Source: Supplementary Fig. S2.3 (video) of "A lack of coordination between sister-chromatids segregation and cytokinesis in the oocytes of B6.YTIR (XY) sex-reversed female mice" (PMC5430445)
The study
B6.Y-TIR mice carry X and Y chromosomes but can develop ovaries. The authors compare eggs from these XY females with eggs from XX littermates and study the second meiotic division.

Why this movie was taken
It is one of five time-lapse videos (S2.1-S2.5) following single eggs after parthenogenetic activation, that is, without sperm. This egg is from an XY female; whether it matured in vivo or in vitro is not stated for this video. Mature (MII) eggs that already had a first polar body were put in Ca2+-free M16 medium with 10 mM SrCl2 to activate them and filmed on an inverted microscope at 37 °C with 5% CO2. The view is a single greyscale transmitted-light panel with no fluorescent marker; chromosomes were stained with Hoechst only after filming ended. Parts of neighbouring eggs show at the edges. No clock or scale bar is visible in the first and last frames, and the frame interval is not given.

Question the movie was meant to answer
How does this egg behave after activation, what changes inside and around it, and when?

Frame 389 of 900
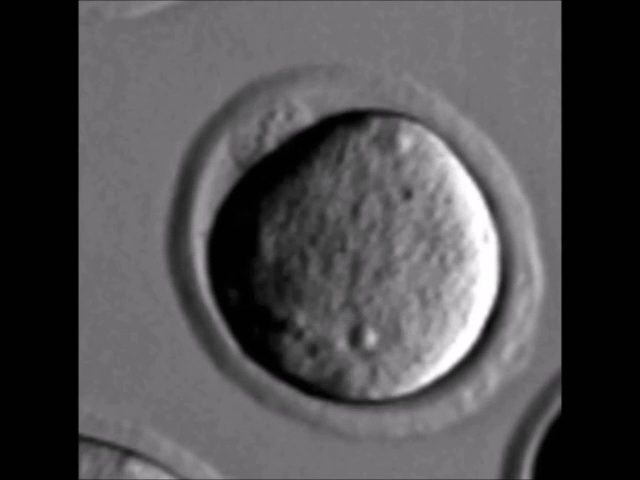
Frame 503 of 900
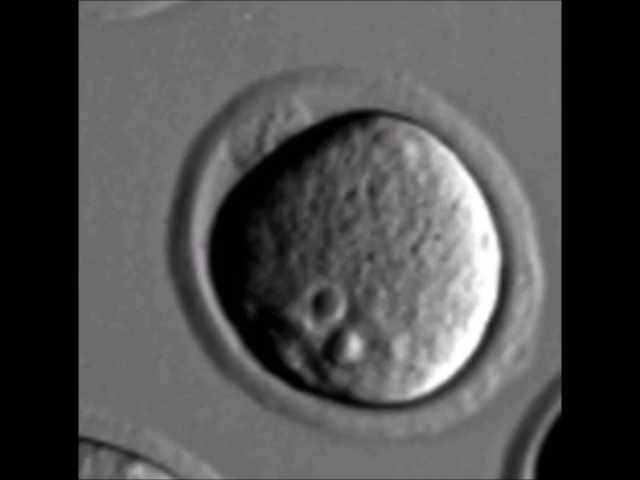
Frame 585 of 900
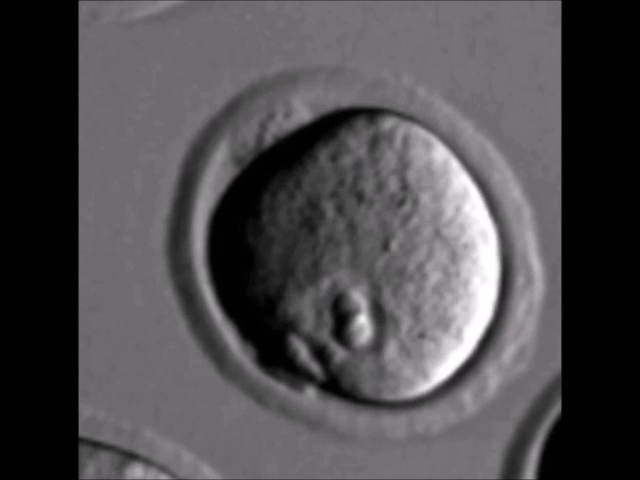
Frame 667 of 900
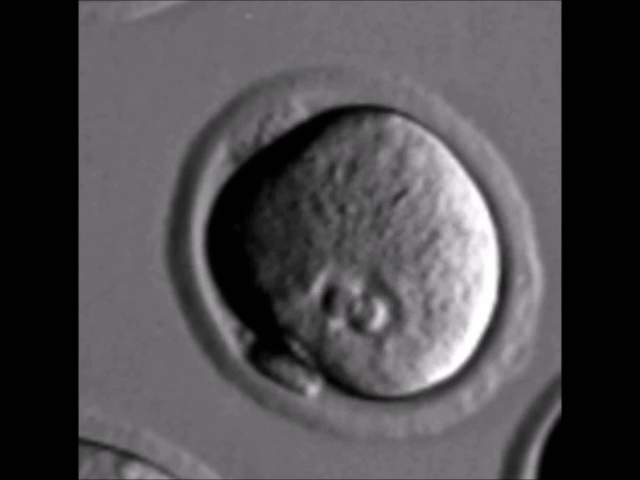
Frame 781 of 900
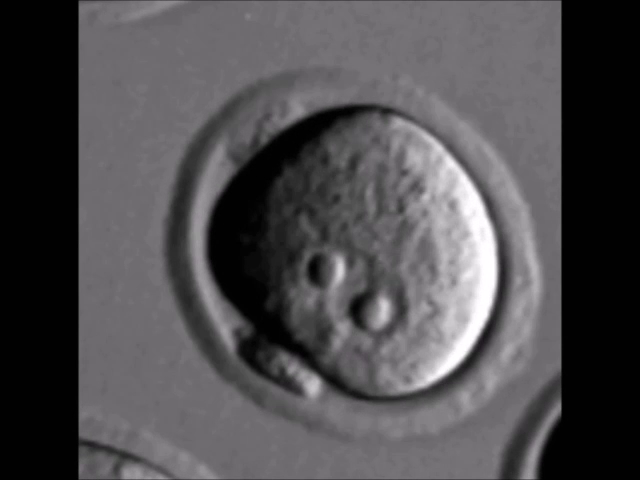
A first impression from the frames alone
Two nuclear-body groups mature separately, suggesting two pronuclei despite a probable second polar body. Seen: one compact round body is already single by frame 389. A separate nearby group of two or three small pits (frames 389-458) reduces to one rounded, rimmed body by 484-503. The two final bodies then stay distinct to the end at similar size. Known: small nucleolus precursor bodies tend to coalesce within one pronucleus, and parthenogenetic mouse eggs with a second polar body usually form one pronucleus. Inference: coalescence within one group but not between groups suggests two membrane-bounded compartments, so some or all of the chromatids meant for the polar body may have stayed in the egg. An XY egg could then look as if it completed meiosis II while keeping extra chromosomes. A single pronucleus with poorly fusing bodies, or non-nuclear droplets, remains possible because no complete envelope is visible.

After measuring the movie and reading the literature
Two egg nuclei despite an ejected polar body
In one filmed XY mouse egg, two separate round nuclear bodies form, one of them from two or three smaller ones, and a small cell is still pinched off; the paper already reports that this same egg kept two nuclei and cites it for an "empty" ejected cell.

What could not be tested comes first: there is no envelope or nucleolar marker, no 3D stack, no chromatid count and no full-resolution DNA image for this egg. The reading below concerns 1 egg.

The first reader suspected that this activated XY egg made two pronuclei although it seemed to throw off a second polar body. The evidence supports that, and the paper already says so about this very egg.

The file repeats each real image for about nine frames, giving only about 100 time points. At 371-387 there is rough texture near the lower-left cortex; at 389 one compact body is present, with two or three small pits to its left. By eye, the pits go from three (409-413) to two (419-421) to one dominant body (431-433), and one rimmed body stands by 467-475. An automatic pit counter failed on visible pits, so this rests on eye inspection and single steps could be focus. Body 1 widens from 27 to about 44 px; both bodies end at 40-42 px in an egg about 290 px across. Their outlines overlap at about 575-619 and then come apart to about 55 px. They did not merge, but one focal plane cannot prove that they touched.

A ragged cortical fold appears from about 253-281, before the bodies, partly flattens by 389, and a distinct lobe is clear by 549-603. The paper's order, pronuclei before extrusion, therefore fits the finished lobe but not the first cortical disturbance.

Among 4 other movies opened, 1 (S2.2, XY) shows small bodies merging into two that stay apart, with two clean Hoechst discs. The XX movie S2.1 shows no such pair but is a weak control. Two bodies with a second polar body appear in 1 of 5 movies.

The Hoechst image of this egg, in Fig. 5A, shows two adjoining stained areas with dim centres, a faint spot at the first polar body remnant and no clear spot at the lobe. The areas touch, and a neighbour's glow could hide weak DNA. The supplement names the egg as having a second polar body and two pronuclei; the Results cite it for an 'empty' second polar body. Fig. 5D counts the class, and Fig. 6 shows retained chromatids in another XY egg.

The merging of small bodies is not in the passages read, but it is ordinary: nucleolus precursor bodies fuse to one per mouse pronucleus, and 94% of haploid parthenotes have one (PMC6101414). Their identity here, the completeness of the chromatid sets and the cause remain inference. The finding is real but already reported, so it scores low.

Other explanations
(1) One pronucleus with two unfused NPBs, about 8%. For: Hoechst areas touch and look dumbbell-like; overlap is only in projection. Against: authors scored two pronuclei; 94% single NPB in haploid parthenotes.
(2) Non-nuclear droplets or vacuoles, about 1-2%. Against: Hoechst signal surrounds the same place.
(3) Within the two-pronuclei reading, unequal chromatid sets or a few chromatids in the lobe, about 15-20%. For: one XY egg in Fig. 6 scattered its chromatids; weak lobe DNA could be missed. Against: final bodies are about equal (40 and 42 px), but body size does not measure DNA.
(4) The lobe is not a second polar body, about 10%. For: it starts as a ragged cortical fold that partly flattens at about 371-389 before the lobe is clear at 549-603. Against: it ends as a separate lobe, away from the first polar body remnant, and the authors score it as a second polar body.
(5) Focus or held-frame artefact, about 2% for the bodies themselves; higher for individual merging steps, because pits can leave focus.

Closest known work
PMC5430445 (source, opened in part): same egg, same conclusion, with Hoechst; nothing new is left in the main claim.
PMC6101414 (opened in part): nearest independent paper. Live imaging shows a few small NPBs fusing into one per mouse pronucleus; 94% of haploid parthenotes have one NPB. Same: merging to one body, strontium activation. Differs: not XY oocytes, fluorescent markers, no empty polar body. Left over: only the unlabelled description of this merging in one or two XY eggs.
PMC3179692 (opened by keyword only, no match): no support taken from it.

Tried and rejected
Automatic pit counting (failed its positive case); blob-detector sizing (failed on larger synthetic discs), replaced by row-profile widths; frames to minutes (no clock or interval); overlap at 575-619 as a true collision (single focal plane); S2.1 as a clean negative (granules); Hoechst panel as decisive on its own (tiny, touching areas, neighbour glow).

